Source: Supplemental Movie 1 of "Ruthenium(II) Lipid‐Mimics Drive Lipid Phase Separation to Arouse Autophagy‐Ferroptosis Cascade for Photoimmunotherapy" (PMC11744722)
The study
The authors make ruthenium(II) complexes carrying alkyl chains of different lengths, intended to mimic lipids, and test how they interact with natural lipids in vitro, in cultured cancer cells and in mice. Ru-LipM is the complex with two dodecyl (12-carbon) chains; it is luminescent.

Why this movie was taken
It belongs to the cell-free experiments; no cells are present. The saturated phospholipid DMPC (100 µM) and Ru-LipM (10 µM) were mixed in chloroform in a confocal dish, the solvent was left to evaporate, and 2% Tween-20 buffer was added to resuspend the mixture. It was filmed on a laser scanning confocal microscope. Red appears to be Ru-LipM emission (excitation 488 nm, emission 607 ± 20 nm); grey appears to be a transmitted-light image overlaid with it. DMPC carries no separate dye. Single panel. No clock is printed and the frame interval is not stated. The white scale bar has no printed length; the related still figure uses 10 µm, but this is not confirmed for the movie.

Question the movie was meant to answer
How do the form, distribution and movement of the lipid and complex mixture behave over time in buffer?

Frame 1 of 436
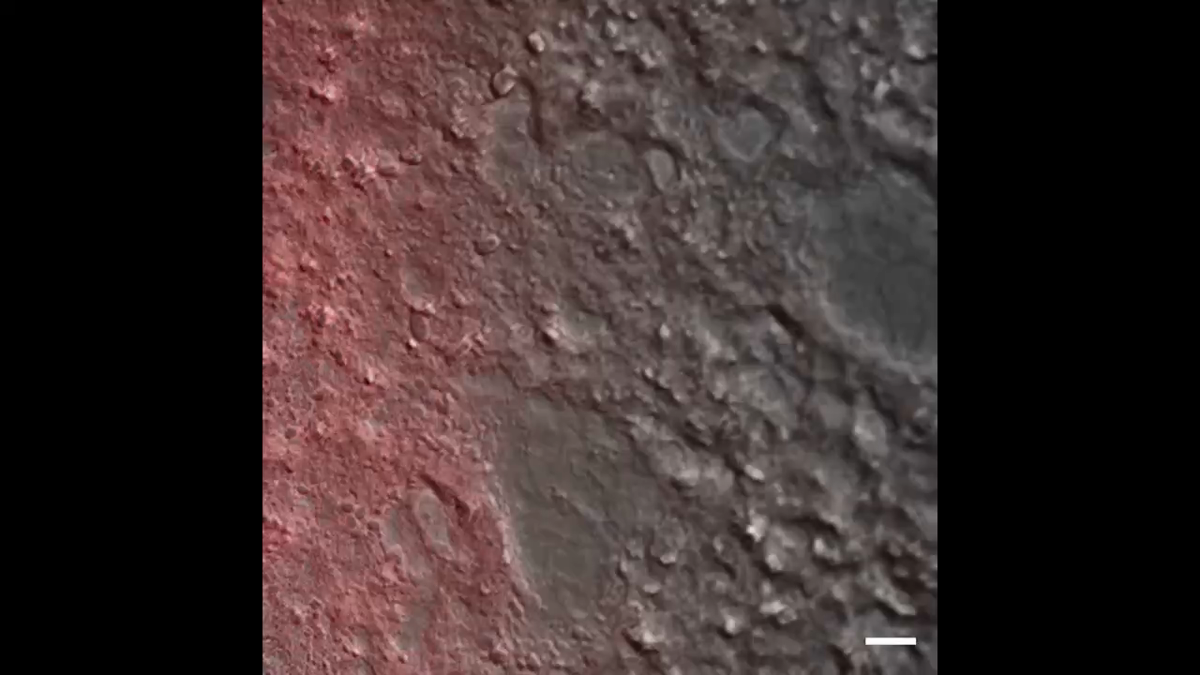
The system is a lipid film rehydrating without any cells. DMPC, with two saturated 14-carbon chains, forms bilayers that in pure form melt from gel to fluid near 24 °C. Ru-LipM should insert beside it, with its dodecyl chains in the oily core and its charged ruthenium head at the water interface, at about one complex per ten lipids. In dried phospholipid films generally, water enters between stacked bilayers, which swell and can bud into tubes or vesicles; like-charged heads help push the layers apart. Tween-20, here far above its micelle-forming concentration, can also loosen bilayers and carry lipid into mixed micelles. The movie tests which form wins, and whether Ru-LipM travels with the lipid.

At the start, the material is still mostly a crowded, film-like deposit. Ru-LipM emission is strong in the finely granular region and fades gradually into coarser, lumpy material, so the complex is probably unevenly deposited, although film thickness or a tilted focal plane could also produce this gradient. Smooth, weakly emitting patches interrupt the deposit, probably buffer-filled gaps or thin film. A few rounded, rimmed bodies suggest that swelling into vesicle-like structures has begun, but one frame cannot show whether they are hollow or moving.

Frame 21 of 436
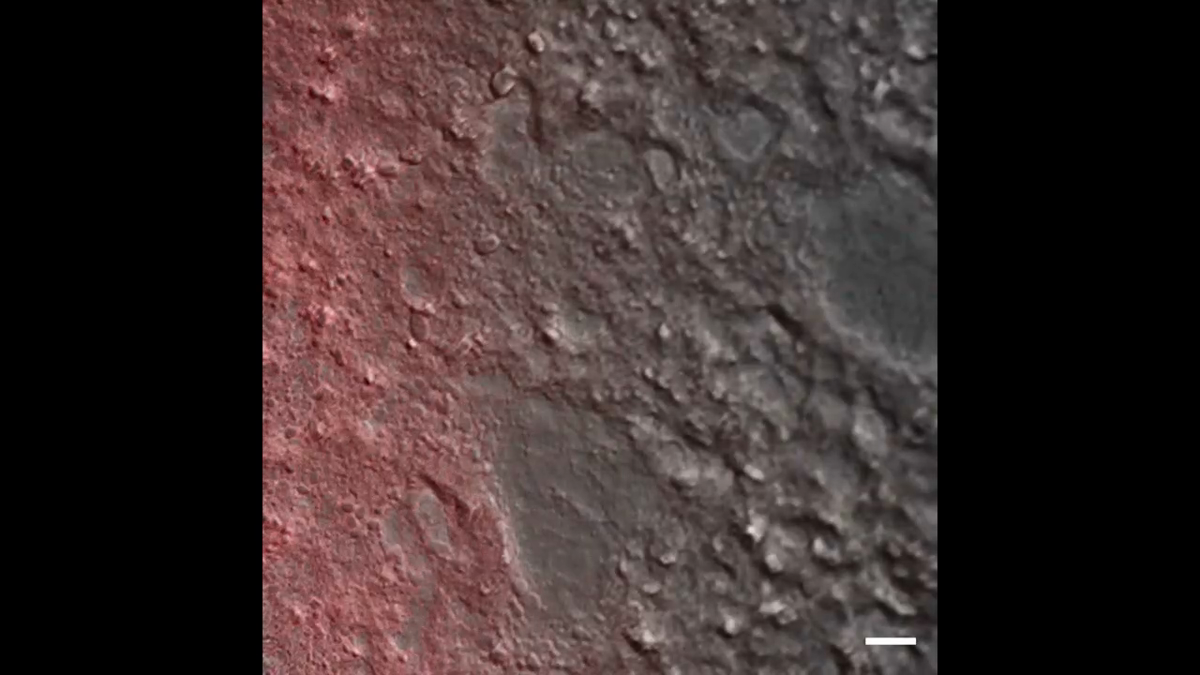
The lipid and Ru-LipM deposit shows no change over this interval, but this says little about the film itself, because these frames appear to repeat a single image. The lumps, the borders of the smooth patches and the rounded, rimmed bodies do not shift at all, and even the slight jiggling expected of loose material in buffer is missing. The film may be stuck down, still dry, or simply not re-imaged, so its stillness cannot show that it is anchored or that Tween-20 has failed to erode it.

Ru-LipM emission also keeps the same distribution, strongest in the finely granular region. For the same reason, this cannot test whether the complex stays within the lipid. The rounded, rimmed bodies are therefore present from the start of what we can see, and whether they reflect early swelling or the way the film dried remains open.

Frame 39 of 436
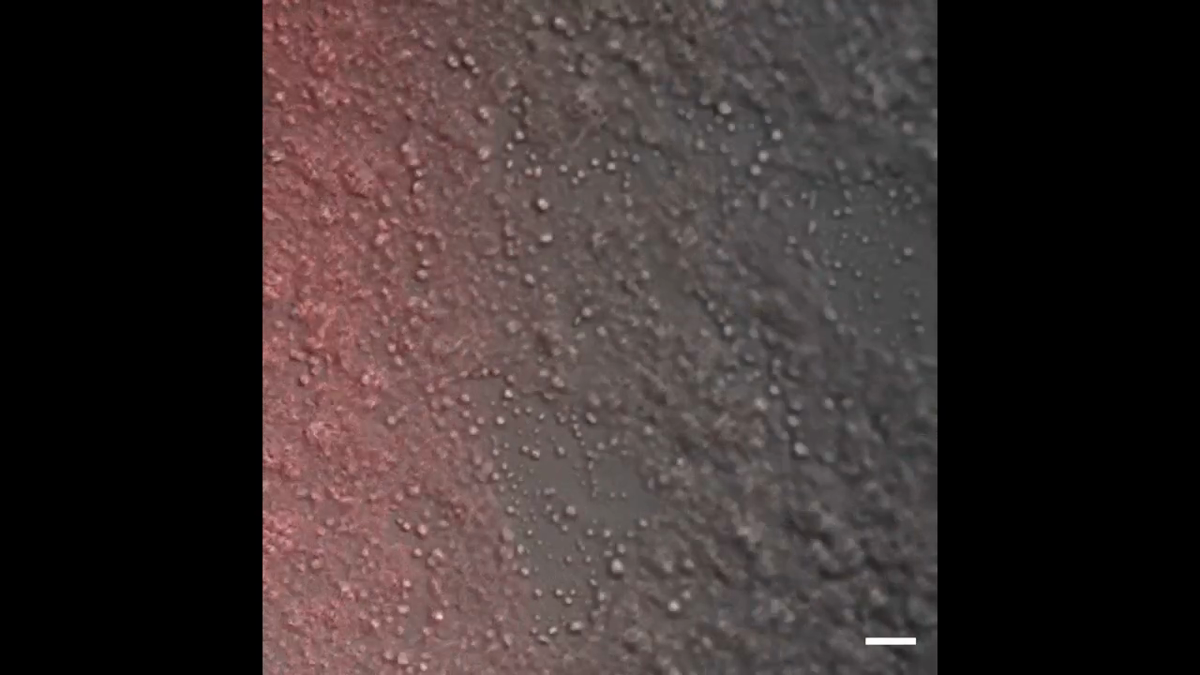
The lipid film is breaking up into beads, probably because buffer has now soaked in. Its coarse ridges and rimmed bodies give way abruptly to a softer surface, and small round bodies dot the formerly smooth patches. In a second step these bodies become larger, also along cracks in the thicker film, while in the central bare patch many of the tiniest already vanish, so lipid there is being gathered into fewer, larger bodies. Hydrated bilayers probably bulge and close into vesicles, fed by surrounding lipid, since curling up hides the exposed hydrophobic edges. Tween-20 may help by softening the bilayer, though solid lipid or mixed droplets would look similar. Better refractive-index matching or a focus shift could explain some of the lost relief.

The main patches stay in place, so beading occurs on a still-anchored film. Ru-LipM emission keeps its gradient, and beads beyond the rich region emit weakly, suggesting they form from local material. The changes come in jumps because each image is held for several frames, so the film may have remodelled smoothly between images.

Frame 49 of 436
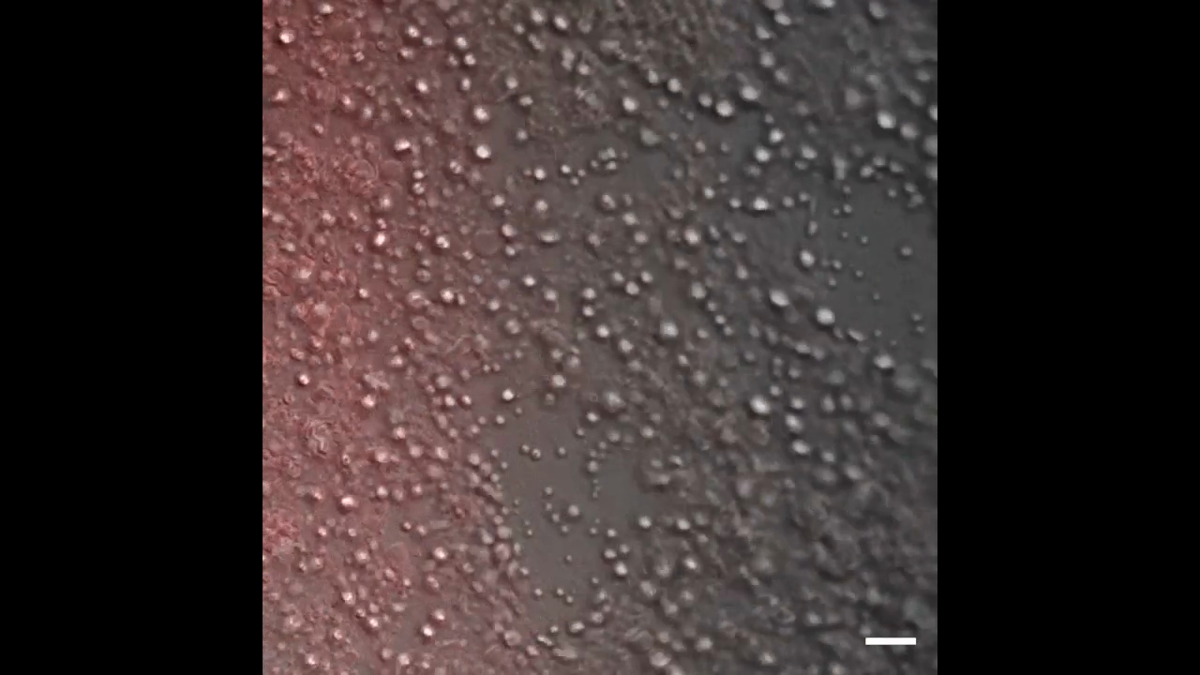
The film keeps turning into round bodies, in two steps separated by a pause, and thick film now beads as readily as its edges. Bodies over the thicker film enlarge most, while those in the bare patches stay small and many of the tiniest disappear. This supports local feeding: growth is probably limited by how much hydrated lipid lies within reach. The lost ones may have merged, dissolved into Tween-20 micelles or drifted out of focus, and I see no clear fusion. Smoother ground opens between bodies as relief fades, consistent with the film being drawn into them, although swelling could also flatten it.

Many bodies hold their positions while growing, so they are probably still tethered to film or glass. Free vesicles would wander. Ru-LipM emission keeps its gradient, strongest in the granular film, and the bodies there are not clearly richer than the film around them. The complex therefore shows no large-scale spread, but its share inside the bodies remains uncertain.

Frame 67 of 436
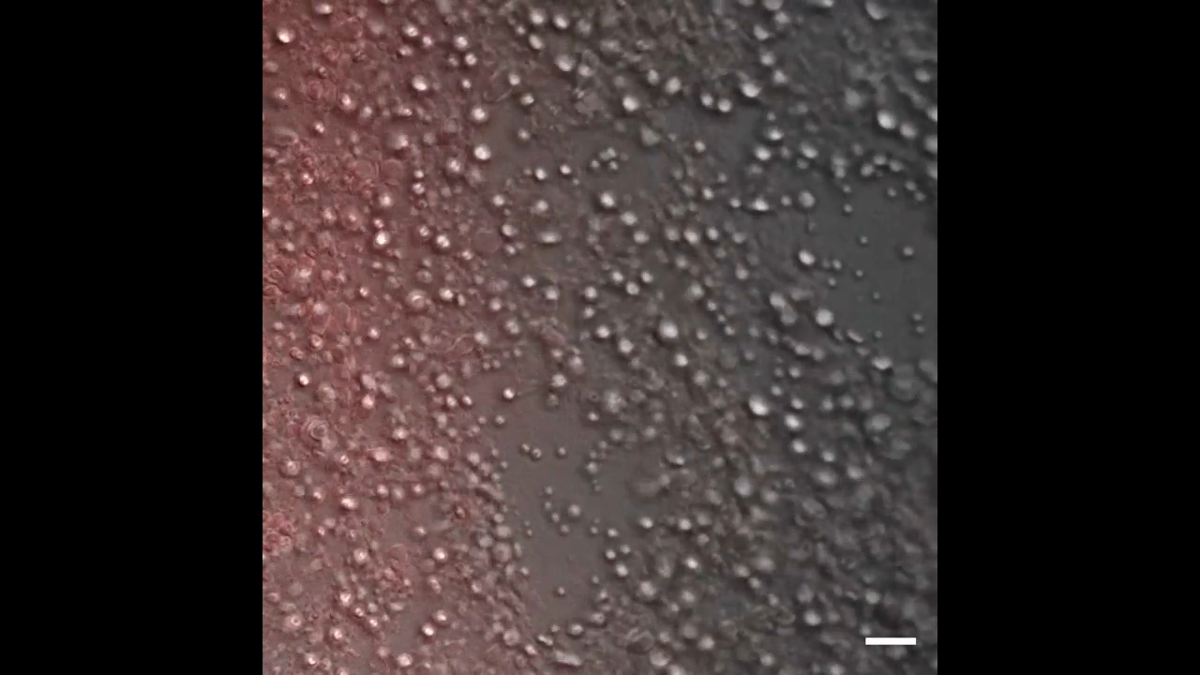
The film is now resolving into more separate round bodies, and some seem to be organising internally, again in two steps with a hold between them. Lumpy ridges in the thick, Ru-LipM-poor film round up at the first step, so even the deepest deposit has probably hydrated enough to curl and close. In the Ru-LipM-rich film, a tangled knot becomes a body with concentric rings, as expected if stacked bilayers close into a multilamellar vesicle; this favours vesicles over solid beads, though defocus can also produce rings. A few thin threads appear beside bodies, possibly lipid tubes.

In the bare patches, more of the smallest bodies vanish while larger neighbours stay put. Tween-20 micelles could be dissolving them or carrying their lipid to larger bodies, but detachment is equally possible. Ru-LipM emission follows the folded and ringed structures in its rich zone and keeps its gradient, so the complex probably reorganises with the local lipid, with no obvious large-scale spread.

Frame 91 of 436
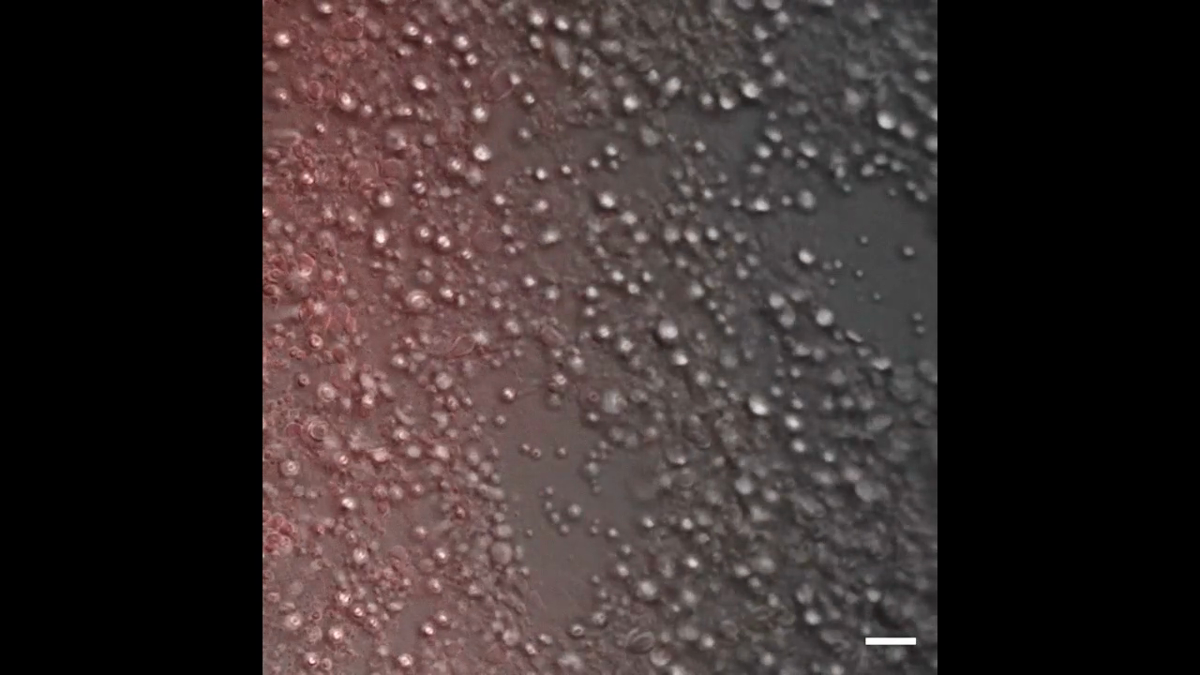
The film is still remodelling, in two small steps separated by holds, and neighbouring bodies now seem to combine. In the Ru-LipM-rich zone, a small body touching a brighter one disappears as its partner lengthens. At the edge of a bare patch, a tight cluster becomes fewer, rounder bodies. Fusion would cut curvature and exposed edge, and fluid or Tween-20-softened bilayers should fuse more readily. I did not see the joining itself, so detachment remains possible. A few more tiny bodies vanish from the bare patches while most neighbours stay anchored.

Where Ru-LipM is abundant, more bodies show emitting rims around paler centres, and thread-like folds become clearer. This strengthens the case for vesicles and tubes with Ru-LipM in their bilayers, although emission and refraction at the edges overlap in this view. Emission in the intermediate film also creeps up slightly, but it does so mostly while a single image is held, so video compression explains it better than lipid mixing. The overall gradient persists.

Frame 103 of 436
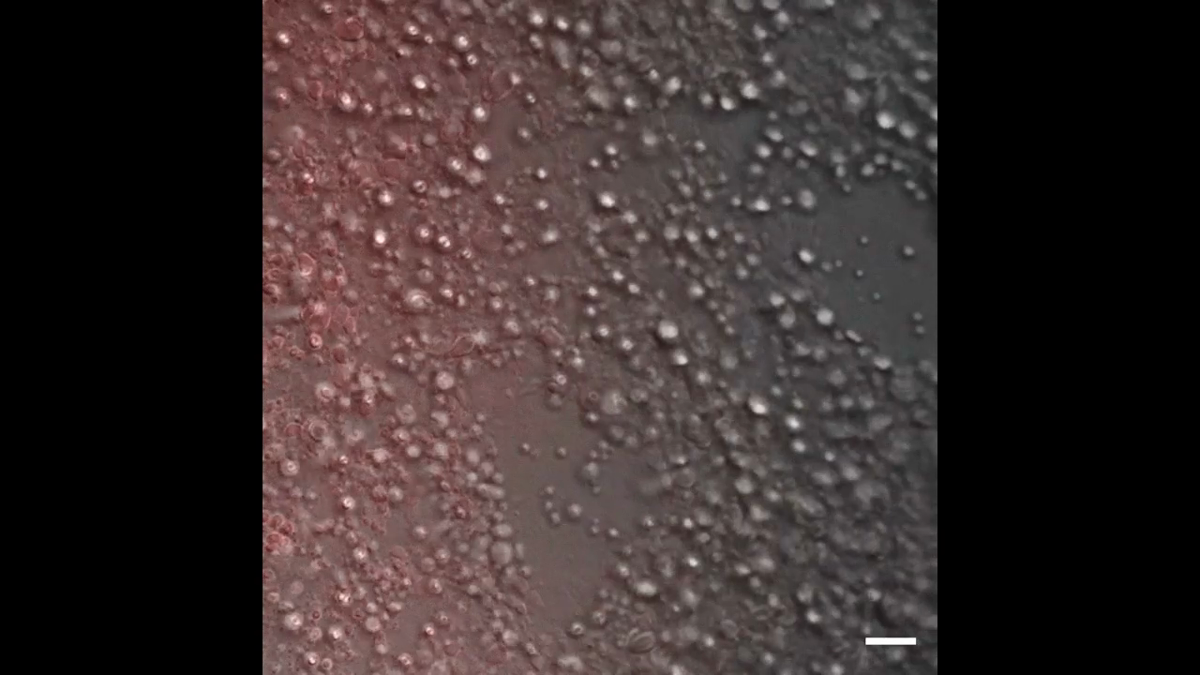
The film is now losing bodies more than making them, in one step early in the interval and another at its end, with a long hold between. Small bodies in the bare patches keep disappearing. One member of a touching pair is lost without its partner clearly growing, and in the last step a larger, bright body at the patch margin goes too. Fusion alone does not explain this, so detachment into the buffer or solubilisation by Tween-20 now seems at least as likely as the merging I favoured earlier. A few bodies in the Ru-LipM-rich zone turn hazy, as if rising out of focus, which leans towards detachment. The bare ground near that margin opens slightly, so the film is probably not refilling it.

Most larger bodies stay anchored, and a folded, thread-like structure persists. Ru-LipM emission outlines more small bodies in its rich zone, consistent with the complex staying in their bilayers, while its overall gradient remains.

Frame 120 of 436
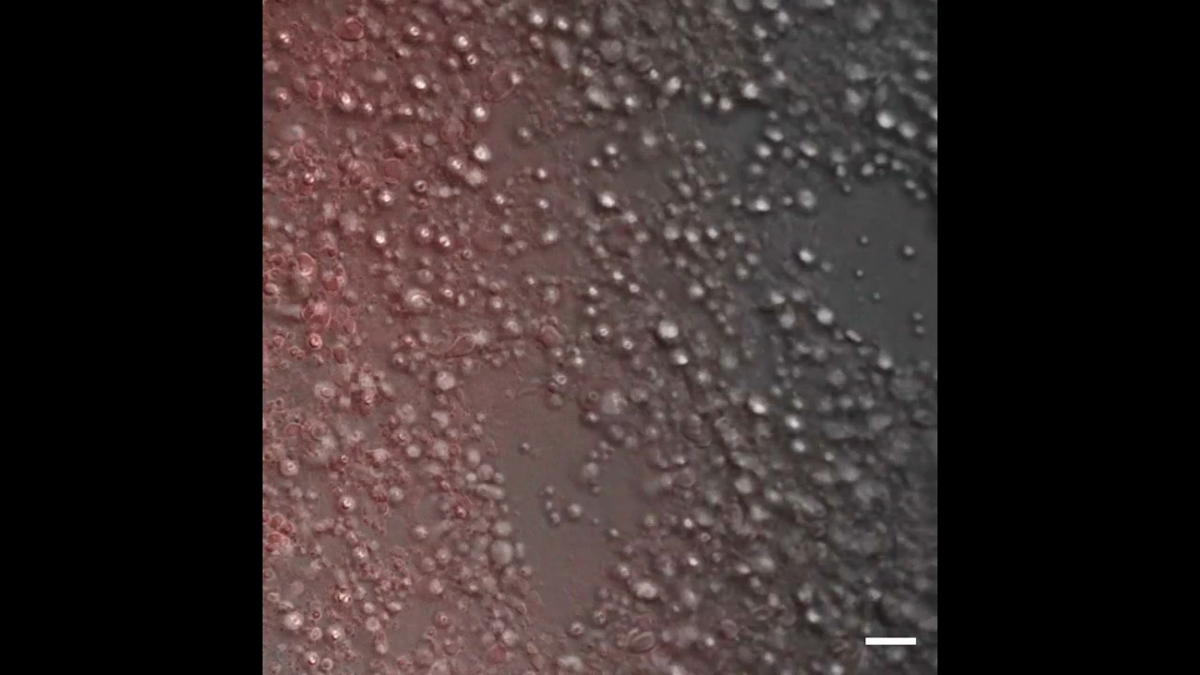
The film keeps remodelling in one small step midway through this interval, with little sign that Ru-LipM itself is travelling. In the Ru-LipM-rich zone, more rimmed outlines form, probably vesicles closing from folded film, while one of two small bodies in the bare patch disappears without its neighbour growing, again favouring detachment or solubilisation over fusion. Most larger bodies stay anchored.

Bodies along the far margin of the central bare patch gain faint emitting rims, and a few emitting rounded forms appear in film that was mostly weak before. This could be Ru-LipM spreading a short way into neighbouring lipid, by lateral diffusion through connected bilayers or in Tween-20 micelles, or folds coming into focus. Average emission in the intermediate film and bare patch rises by only about 15 to 20 per cent, and more than half of that comes while the same image is held, so video compression accounts for much of it. The gradient is essentially unchanged, and the thickest film farther out stays weak.

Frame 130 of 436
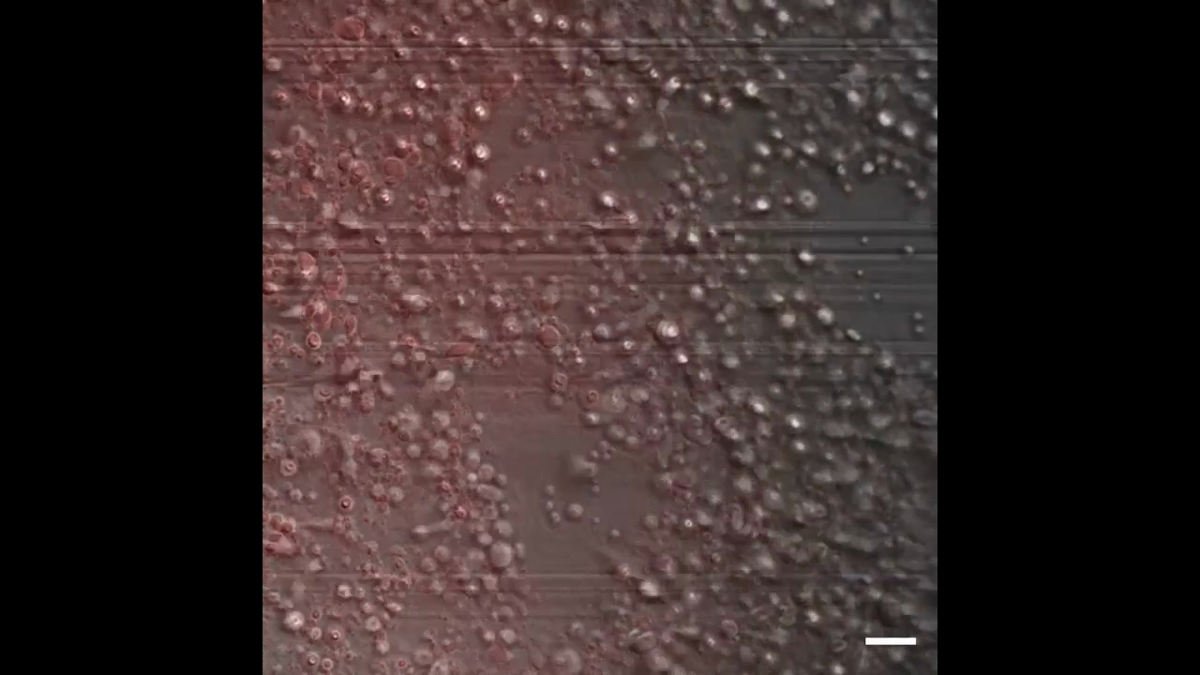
The film is being mechanically disturbed while it continues to reorganise, in one step early and another at the end, with a hold between. Sharp horizontal bands, strongest in the last step, probably record buffer or lipid moving, or the dish shaking, during the line scan. Several bodies in the Ru-LipM-rich and intermediate film disappear in that step, some within these bands, so detachment by flow is plausible, though distortion may hide some. Many larger bodies keep their places.

Ru-LipM emission first jumps across the intermediate and even the thick film, then partly retreats. Such a sudden, field-wide rise and reversal argues against one-way diffusion. The whole field also shifts slightly with the jump, so a change of focus or illumination during the disturbance fits better. More lasting is a local change: several bodies that had emitting rims now emit across their faces. Ru-LipM-bearing lipid may have collected inside them, or focus may now cut their membrane caps. A fine thread joining bodies above the intermediate film persists through both steps, probably a lipid tube drawn between anchored bodies.

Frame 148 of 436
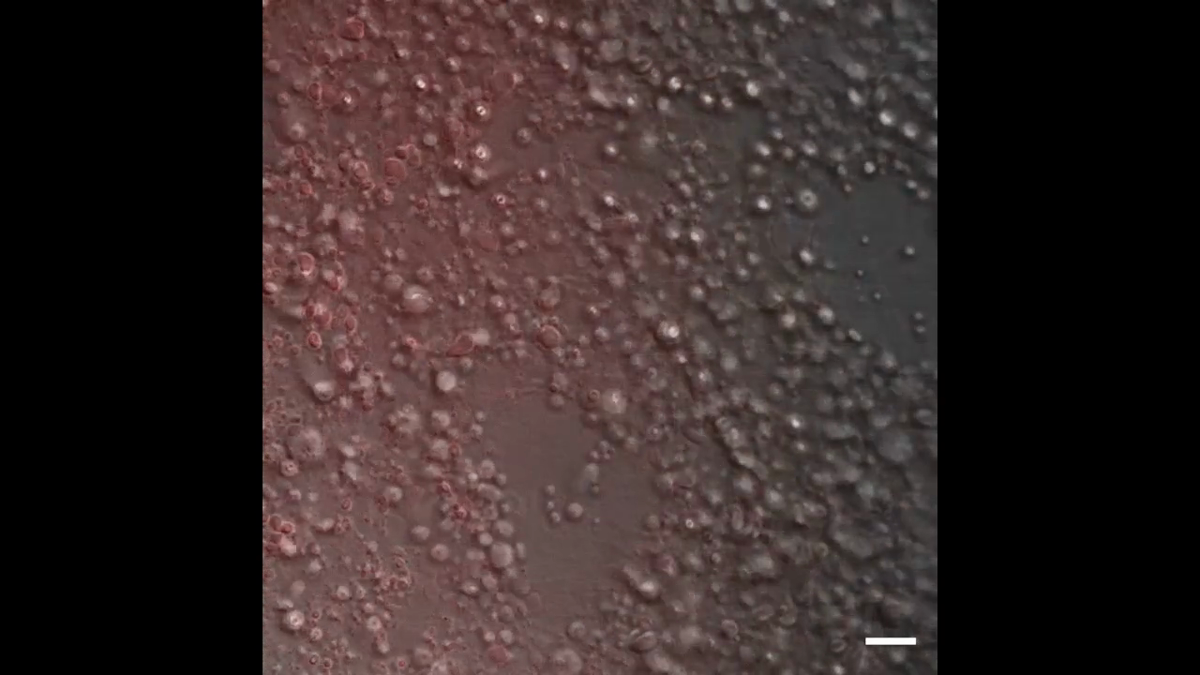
The mechanical disturbance has passed and the film goes on shedding and rounding its bodies, in one large step early in the interval and a smaller one at its end, with a hold between. Once the line-scan bands vanish, many small bright bodies in the Ru-LipM-rich zone are missing and smoother ground lies between those that remain, while larger, hazier bodies appear. Flow probably dislodged weakly held vesicles, some of which drifted or rose; Tween-20 solubilisation or refocusing could contribute. Most isolated bodies in the bare patches stay put, so attachment strength evidently varies.

A Ru-LipM-emitting teardrop survives the disturbance. It had looked like a flattened spindle where a scan band crossed it, and now shows much the same outline as before, with an emitting rim, a slightly paler interior and a narrow tail, so the flattening was probably scan distortion and not water uptake. The rim still supports Ru-LipM residing in a closed or folded bilayer, perhaps a hollow one. The thread between anchored bodies also remains, fainter by the end, so that tube probably held through the flow. The overall Ru-LipM gradient persists.

